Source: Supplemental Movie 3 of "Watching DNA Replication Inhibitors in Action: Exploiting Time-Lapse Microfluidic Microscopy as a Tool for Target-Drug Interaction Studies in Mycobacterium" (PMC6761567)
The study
The authors grow fluorescent reporter strains of Mycobacterium smegmatis in microfluidic chambers and film single cells before, during and after exposure to drugs that affect DNA replication.

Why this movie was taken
It covers griselimycin (GM), which binds the beta sliding clamp where the polymerase alpha subunit docks. Three strains are shown: Alpha-EYFP/DnaN-mCherry (left), DnaN-mCherry/ParB-mNeon (top right) and Alpha-EYFP/ParB-mCherry (bottom right). Alpha is the catalytic subunit of DNA polymerase III, DnaN is the beta clamp, and ParB marks the oriC region. EYFP and mNeon are green; mCherry is labelled magenta and can look red. The blue background is probably the DIC image (not stated). Drug-free medium until 300 min, GM at 10x IC50 from 300 to 600 min, then washout. Images every 10 min; printed clock 0 to 790 min. Scale bars 5 µm.

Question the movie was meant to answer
How do the replisome proteins, the oriC regions and the cells behave before, during and after GM exposure?

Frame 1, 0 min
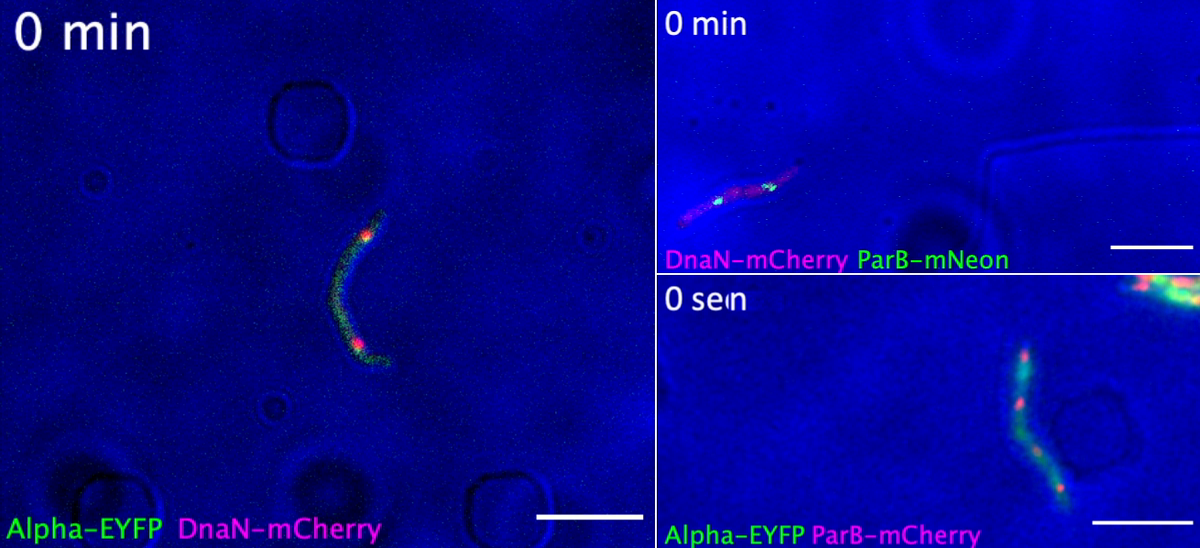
These Mycobacterium smegmatis cells copy a single circular chromosome from oriC. The ring-shaped beta clamp, DnaN, encircles DNA and tethers the polymerase III alpha subunit so that synthesis is processive. ParB binds parS sites near oriC and, with ParA, moves the duplicated origins apart. Griselimycin occupies the pocket where alpha docks on the clamp, so the experiment asks whether replisomes fall apart or lose only alpha, and what then happens to the origins, growth and division.

The cells are still drug-free. In the Alpha/DnaN cell, DnaN is concentrated in two foci, one toward each end, probably marking two active replication sites on sister chromosomes, since clamps load at forks. Alpha is enriched at both DnaN foci, as expected for docked polymerase, while the rest of it is spread along the cell and probably not bound at forks. The DnaN/ParB cell has two separated origin regions, so its oriC has been duplicated and segregated, but its DnaN is largely diffuse, perhaps because it is between replication rounds. The Alpha/ParB rod holds four spaced ParB foci, consistent with two origins in each of two sisters that have not yet separated, or with four in one cell. Alpha forms only broad, weak patches between them.

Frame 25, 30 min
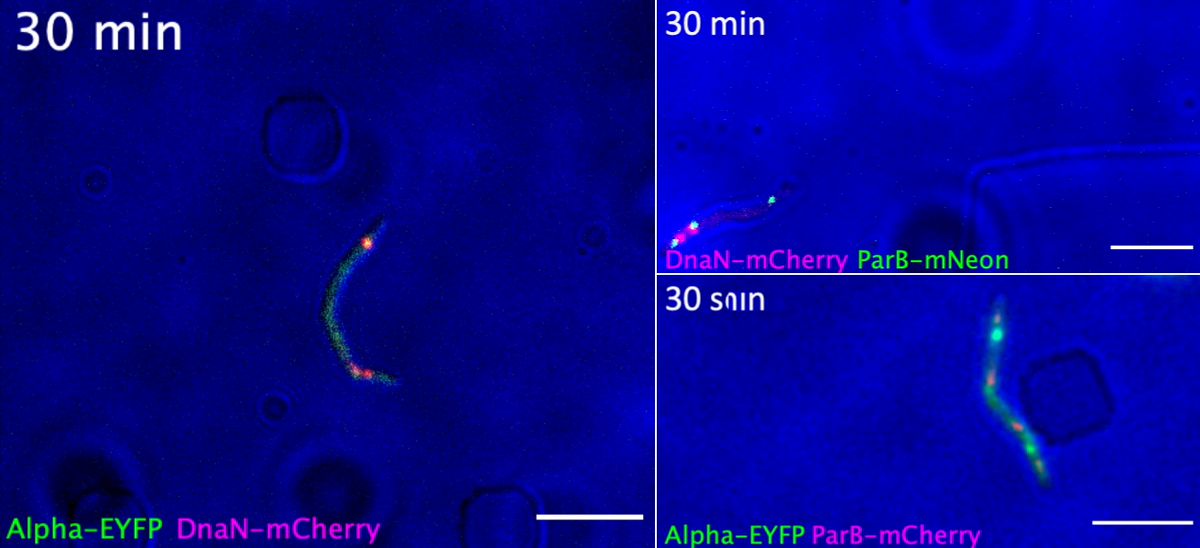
Drug-free replication is under way, most clearly in the DnaN/ParB cell, which probably started a new round between 10 and 20 min. DnaN was still diffuse at 10 min, then gathered into strong foci near one pole, with ParB on either side by 30 min. This is what newly loaded clamps between duplicated, separating origins should look like, and it supports the earlier guess of a gap between rounds. The origin toward the other pole has no obvious DnaN focus, so the two sister chromosomes may be initiating at different times.

In the Alpha/DnaN cell, one DnaN focus has resolved into a close pair, probably two sister replisomes moving slightly apart. Alpha overlaps the opposite DnaN focus, as expected for clamp-bound polymerase.

In the Alpha/ParB rod, alpha condenses into a focus between the ParB pair in each half, first in one, then the other. This favours two replicating sister chromosomes, although sharper focus may exaggerate the change.

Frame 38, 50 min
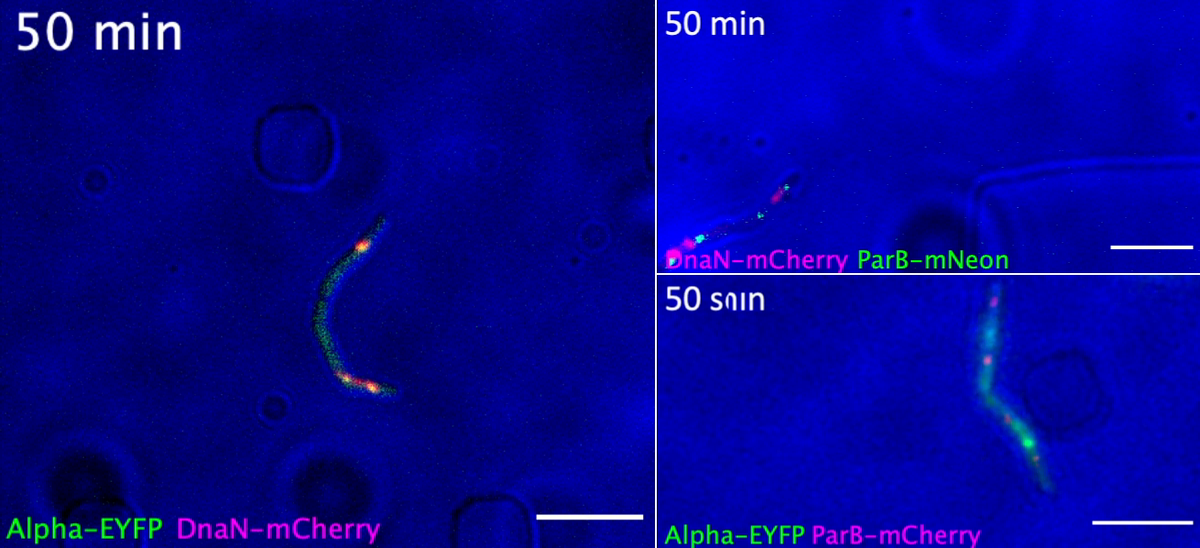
The second chromosome of the DnaN/ParB cell has now begun its own round of replication, about 20 min after its sister. Clamps gather beside the lone distal origin by 40 min, and by 50 min two ParB foci flank an elongated DnaN signal. This strengthens the case for asynchronous initiation: the duplicated origins are moving apart, probably pulled by ParA, while the forks stay between them.

In the Alpha/DnaN cell, the close DnaN pair widens from roughly 0.6 to 1.4 µm, supporting two replisomes that can move independently. Alpha now overlaps both of them as well as the opposite focus, as expected for polymerase docked on clamps.

In the Alpha/ParB rod, alpha disperses in one half but is focal again in the other after fading at 40 min. Replisome turnover or the end of a round could explain this, but so could focal drift, so alpha foci in this strain are weak evidence for fork activity from frame to frame.

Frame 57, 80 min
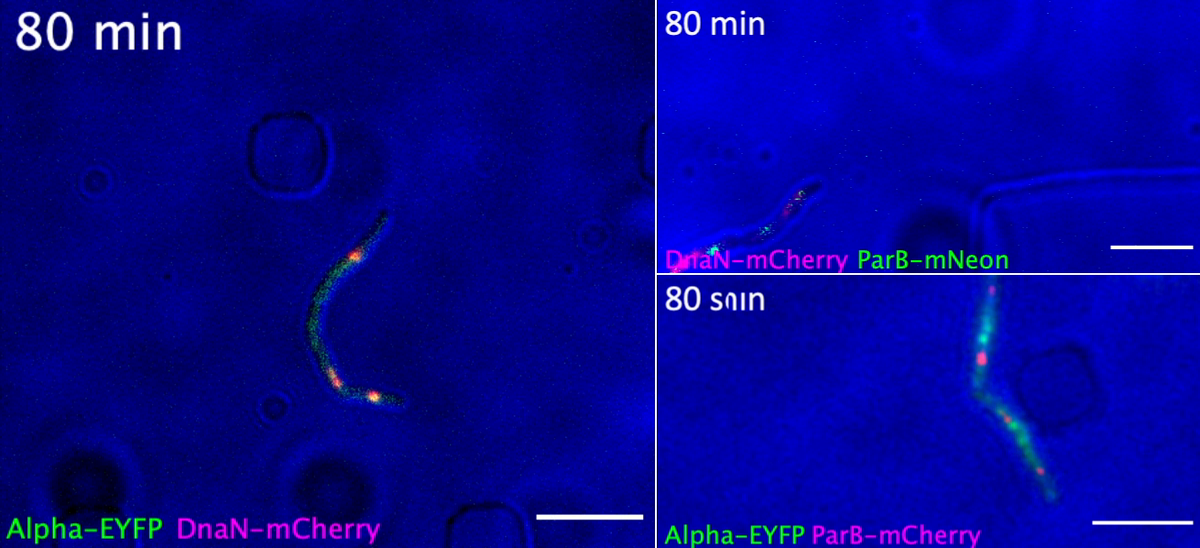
Replication continues in drug-free medium, and the cells keep lengthening as they copy DNA. In the Alpha/DnaN cell, the neighbouring DnaN foci separate further, from about 1.4 to 2 µm, and alpha still overlaps all three foci. This persistent pairing fits clamps and polymerase working together in separate replisomes. The outer foci also lie farther from the poles, as expected if new wall is inserted at the tips, the known mycobacterial growth mode.

In the DnaN/ParB cell, the distal ParB pair widens from roughly 2.3 to 3 µm while clamps remain between the origins, so segregation is proceeding during synthesis. Their DnaN signal is weaker by 80 min, but replication has probably not ended this soon after initiation.

In the Alpha/ParB rod, alpha forms a strong focus in the previously diffuse half at 60–70 min, then several smaller foci appear in both halves at 80 min. Sister replisomes may be separating, though focal drift remains possible. One inner ParB focus enlarges, perhaps because origins there have duplicated but remain unresolved.

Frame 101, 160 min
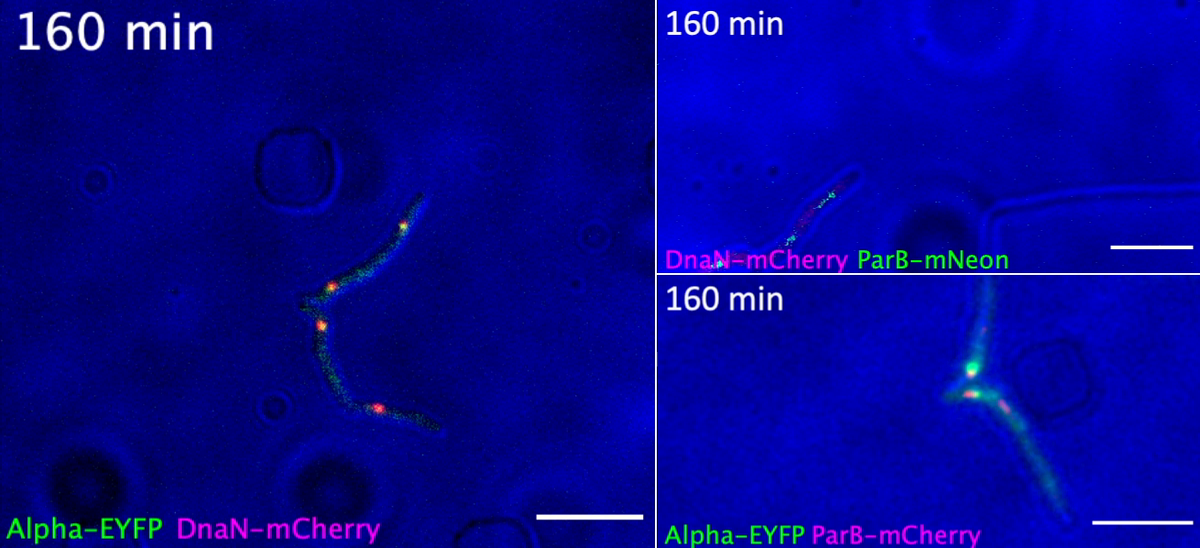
Drug-free cells now pass from one replication round to the next as they divide. The Alpha/DnaN cell bends sharply at midcell by 130 min, as expected for the abrupt V-snapping that separates mycobacterial daughters. At 140 min one daughter has lost its DnaN and alpha foci, and by 150 min it has two well-separated foci with alpha on each, so it probably finished a round and restarted on both sister chromosomes almost together. Its sister keeps an outer focus, but its inner focus disperses at 150 min. By 160 min a new DnaN focus with alpha stands beside the new pole, about 4.7 µm from the outer one. A lost focus followed by one in a different place points to the end of one round and the start of another, rather than forks drifting apart.

In the DnaN/ParB cell, clamps stay between the distal origins until 140 min, then turn faint and diffuse. If that is termination, synthesis lasted nearly two hours, close to the 120 min reported for this kind of reporter strain [PMC5338351].

In the Alpha/ParB pair, alpha disperses from between the origins and by 120 min gathers on the inner ParB focus of each half, suggesting new initiations. One inner origin then splits into two about 1.8 µm apart. The sharp junction, with a projecting tip, favours two separated sister cells over one cell with four origins.

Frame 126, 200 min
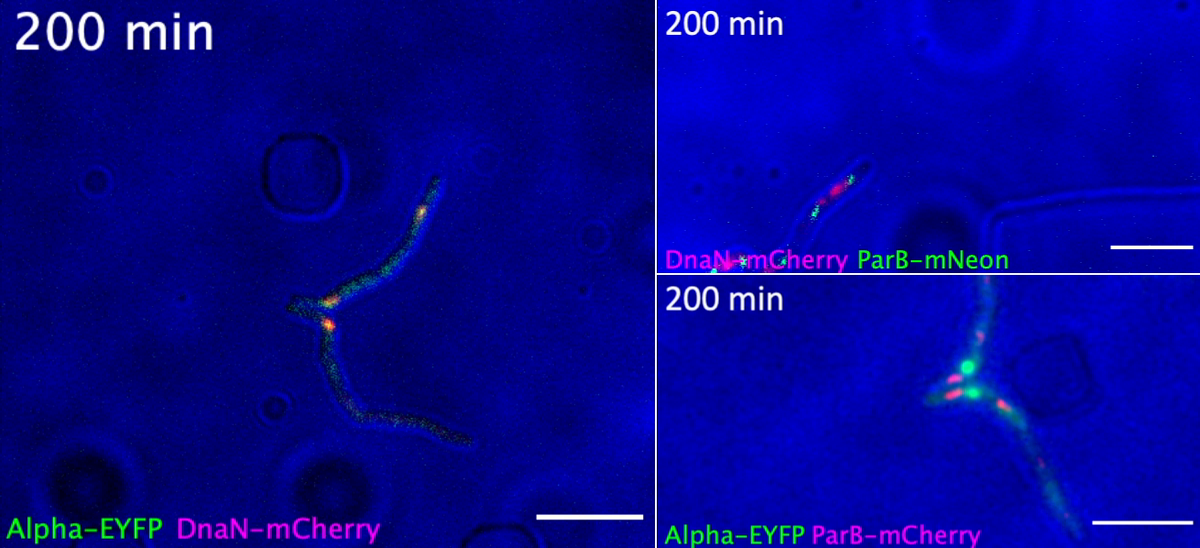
The drug-free cells are now starting and finishing rounds out of step. In the DnaN/ParB cell, DnaN is still diffuse at 170 min, then gathers beside the distal origin at 180 min. Two ParB foci flank it by 190 min and are about 3 µm apart by 200 min, so a new round has begun roughly 140 min after this region's last initiation. That supports termination near 150 min, followed by a short gap.

In each Alpha/ParB sister, alpha forms a strong focus between two ParB foci about 2.5 µm apart. This supports the inferred initiations, with polymerase staying behind as origins separate toward and away from the division junction.

In one Alpha/DnaN daughter, the outer DnaN focus fades at 190 min, after nearly all its alpha has left, and is gone by 200 min. The inner focus, which appeared only at 160 min, keeps both proteins. The outer focus is therefore probably the last part of the older round and the inner one the new round. Polymerase leaving first also suggests that clamps can outlast it briefly as synthesis ends, although focal drift remains possible.

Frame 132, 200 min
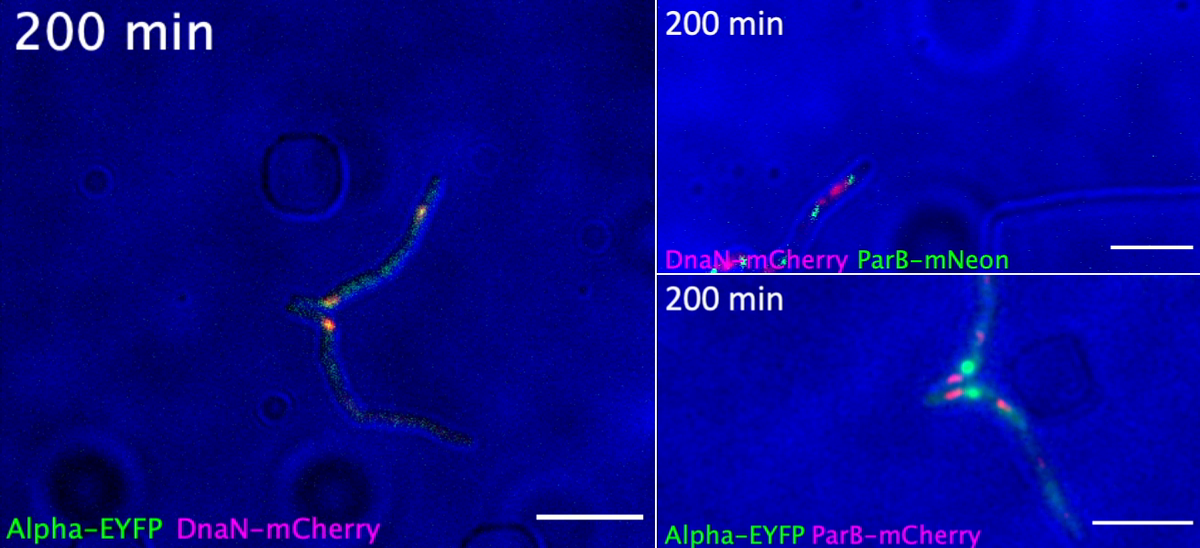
The cells show no new biology here: the clock stays at 200 min and every DnaN, alpha and ParB focus keeps its place and strength, so this is the same time point held on screen. The lack of movement should not be read as stalled forks or paused origin segregation, and it neither supports nor weakens the earlier inferences about termination and restarting.

The drug-free state therefore still stands as described, with DnaN between the separating ParB foci in one strain, alpha between ParB foci in each sister of another, and alpha overlapping the remaining DnaN foci in the third. Griselimycin is still 100 min away, and that overlap of alpha with the clamp is the contact it should disrupt.

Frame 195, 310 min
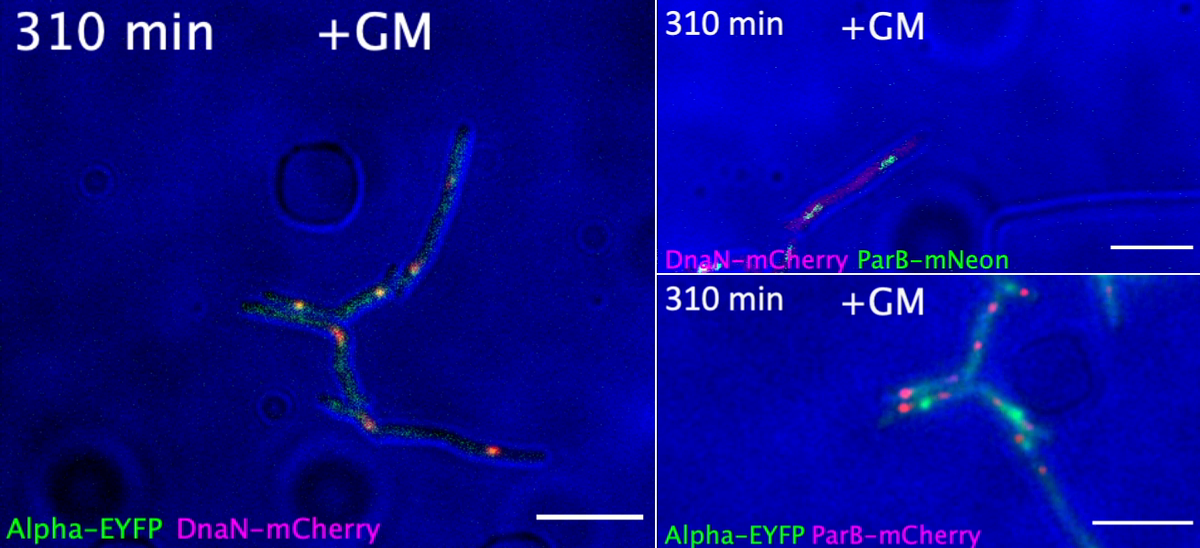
The cells enter griselimycin part-way through unsynchronised division and replication cycles, so few changes at 310 min can yet be blamed on the drug. In the Alpha/DnaN lineage, clamps reappear by 230 min at two sites in the distal half of the lower daughter, about 30 min after its outer focus was lost, so both sister chromosomes there have probably begun new rounds. Projecting tips then appear in both halves of the lineage, at the lower bend and partway along the upper daughter, suggesting two further V-snaps. By 300 min DnaN foci lie on either side of the upper junction. After ten minutes of drug, bright DnaN foci persist and alpha still overlaps them, so these replisomes have not visibly collapsed; drug entry may be incomplete.

In the DnaN/ParB cell, origins separate from about 3 to 5.6 µm. DnaN spreads into a streak by 290–300 min and is diffuse at 310 min, about two hours after initiation. This looks more like normal termination than clamp loss caused by griselimycin, though an added drug effect is possible.

In the Alpha/ParB sisters, the old alpha foci disperse by 270 min. From 280 min alpha refocuses beside an inner origin that has just split into two, and by 300 min both sisters have new foci, so these initiations began before the drug. Their outgrown, branched junctions indicate further divisions.

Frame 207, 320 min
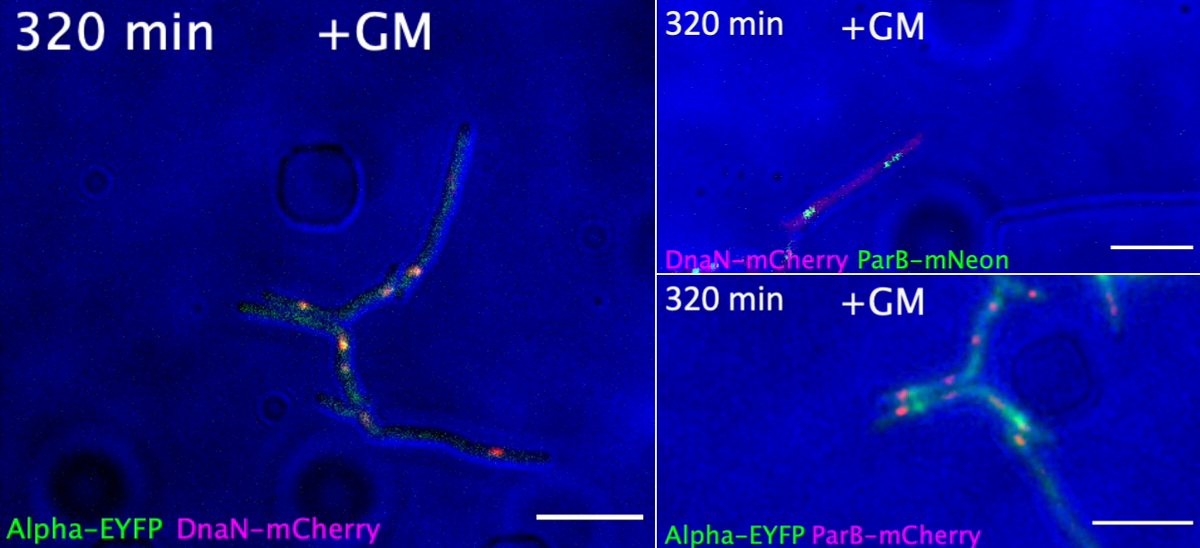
Twenty minutes into griselimycin, replisomes still hold clamps and at least some polymerase, so the drug has not caused a uniform loss of alpha. In the Alpha/DnaN lineage, alpha strengthens at the DnaN focus just below the central bend, which was alpha-poor at 310 min, and a second, weaker focus with alpha appears about 1 µm further along that cell. Sister replisomes separating could explain this. Elsewhere, the focus nearest the far tip of the longest lower cell keeps its DnaN but loses much of its alpha, the change expected if griselimycin blocks docking. The mixture also resembles the drug-free turnover, or small focus shifts.

In the Alpha/ParB family, the alpha focus in one sister disperses while the other keeps a weaker, elongated one. Either early drug action or ordinary turnover fits. The paired ParB foci in the first sister stay separated, so its origin was copied even though its visible polymerase focus lasted only about 40 min.

The DnaN/ParB cell keeps diffuse DnaN between two separated origin regions, so no new round is evident.

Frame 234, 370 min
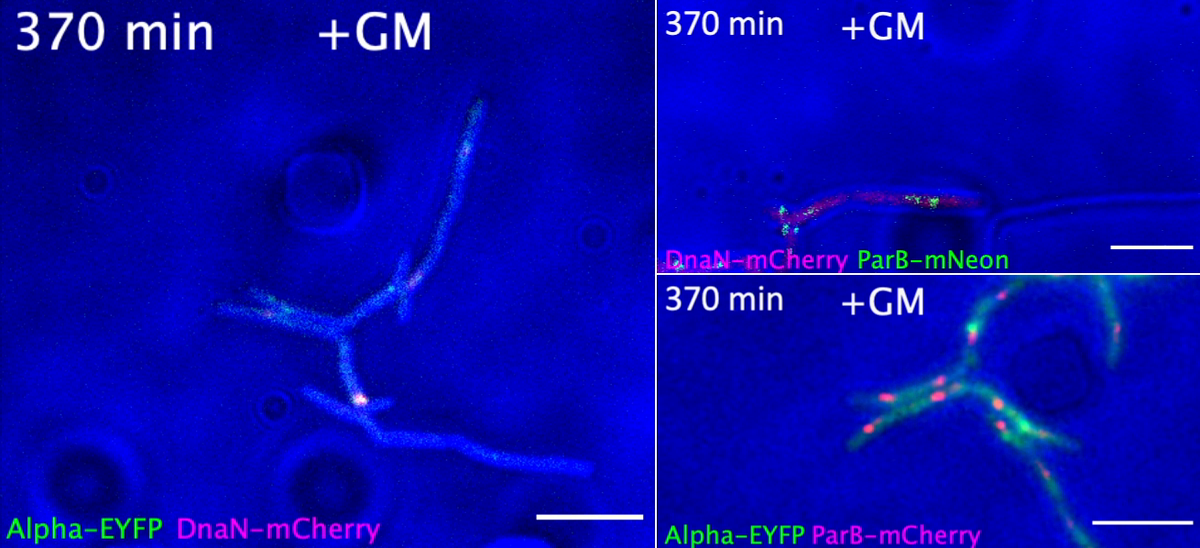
Seventy minutes into griselimycin, cells still grow and divide, but clamps are leaving faster than polymerase. In the DnaN/ParB cell, DnaN gathers brightly on both origin regions at 340 min and stays until 360 min, suggesting that both sister chromosomes initiated in drug. By 370 min the cell has snapped into two daughters and DnaN is diffuse in both, within one 10 min interval and far sooner than the roughly two hours seen before. Abortive rounds would fit, although the snap may have shifted focus.

In the Alpha/DnaN lineage, the longest lower cell loses both its DnaN foci by 330 min, yet alpha foci remain or reappear there, most strongly at 350 min, with no DnaN beneath them. Such bright alpha without clamp was not seen before the drug. If griselimycin simply knocked alpha off clamps that stayed on DNA, the opposite pattern would be expected. One focus, beside a newly projecting division tip, becomes large and DnaN-rich and keeps its alpha, so replisomes differ in how long they resist. The tip of the longest lower cell advances about 2 µm, so growth does not immediately depend on visible replisomes.

The Alpha/ParB family still forms alpha foci near origins, including a new bright one beside the pillar at 370 min, arguing against complete polymerase release.

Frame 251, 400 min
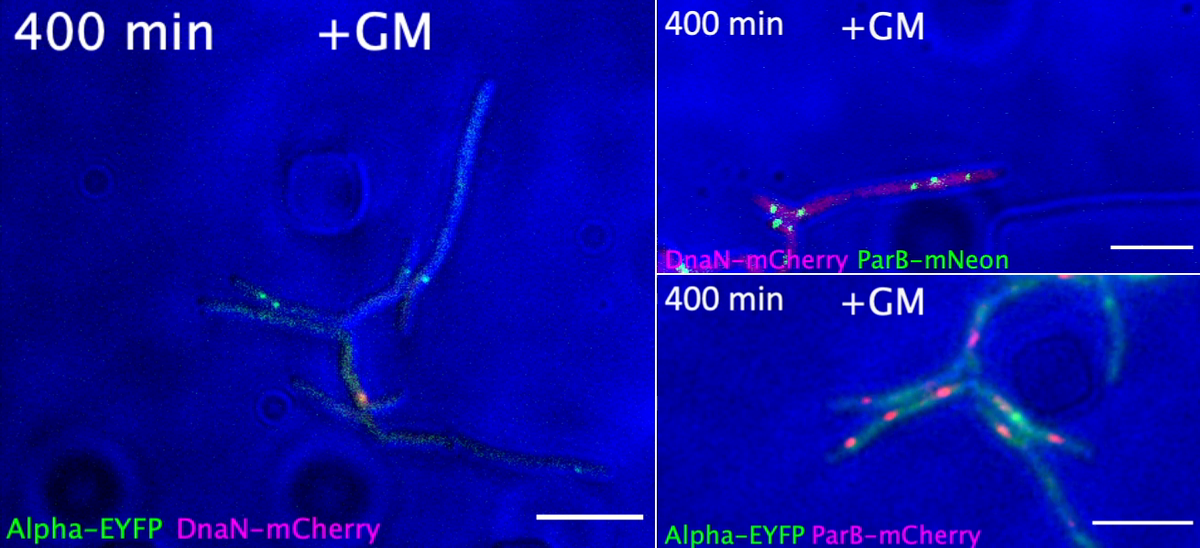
Ninety to 100 minutes into griselimycin, these cells still multiply and separate origins, while visible clamp assemblies become scarcer. In the outer DnaN/ParB daughter, a compact origin cluster becomes two ParB foci about 2.5 µm apart by 380 min and three by 390–400 min, with DnaN diffuse. The round I called abortive therefore probably copied at least the oriC region; the third focus could mean re-initiation before that round finished. ParB foci also crowd the junction where several sister cells meet, too closely to count per cell.

In the Alpha/DnaN lineage, DnaN leaves the replisome beside the upper junction between 360 and 380 min, while alpha stays bright there through 400 min. This is direct evidence at one site that polymerase can remain after its clamp signal has gone. By 400 min another pair of alpha foci about 0.8 µm apart appears in a short outer cell, without obvious DnaN. Polymerase may be held through other replisome proteins, or faint clamps may be missed. Only the large DnaN focus beside the lower junction remains, weaker than before.

The Alpha/ParB family keeps one strong alpha focus but loses another, and ParB foci multiply in one branch. Tips in the Alpha/DnaN lineage still advance 0.7–0.9 µm, so growth continues.

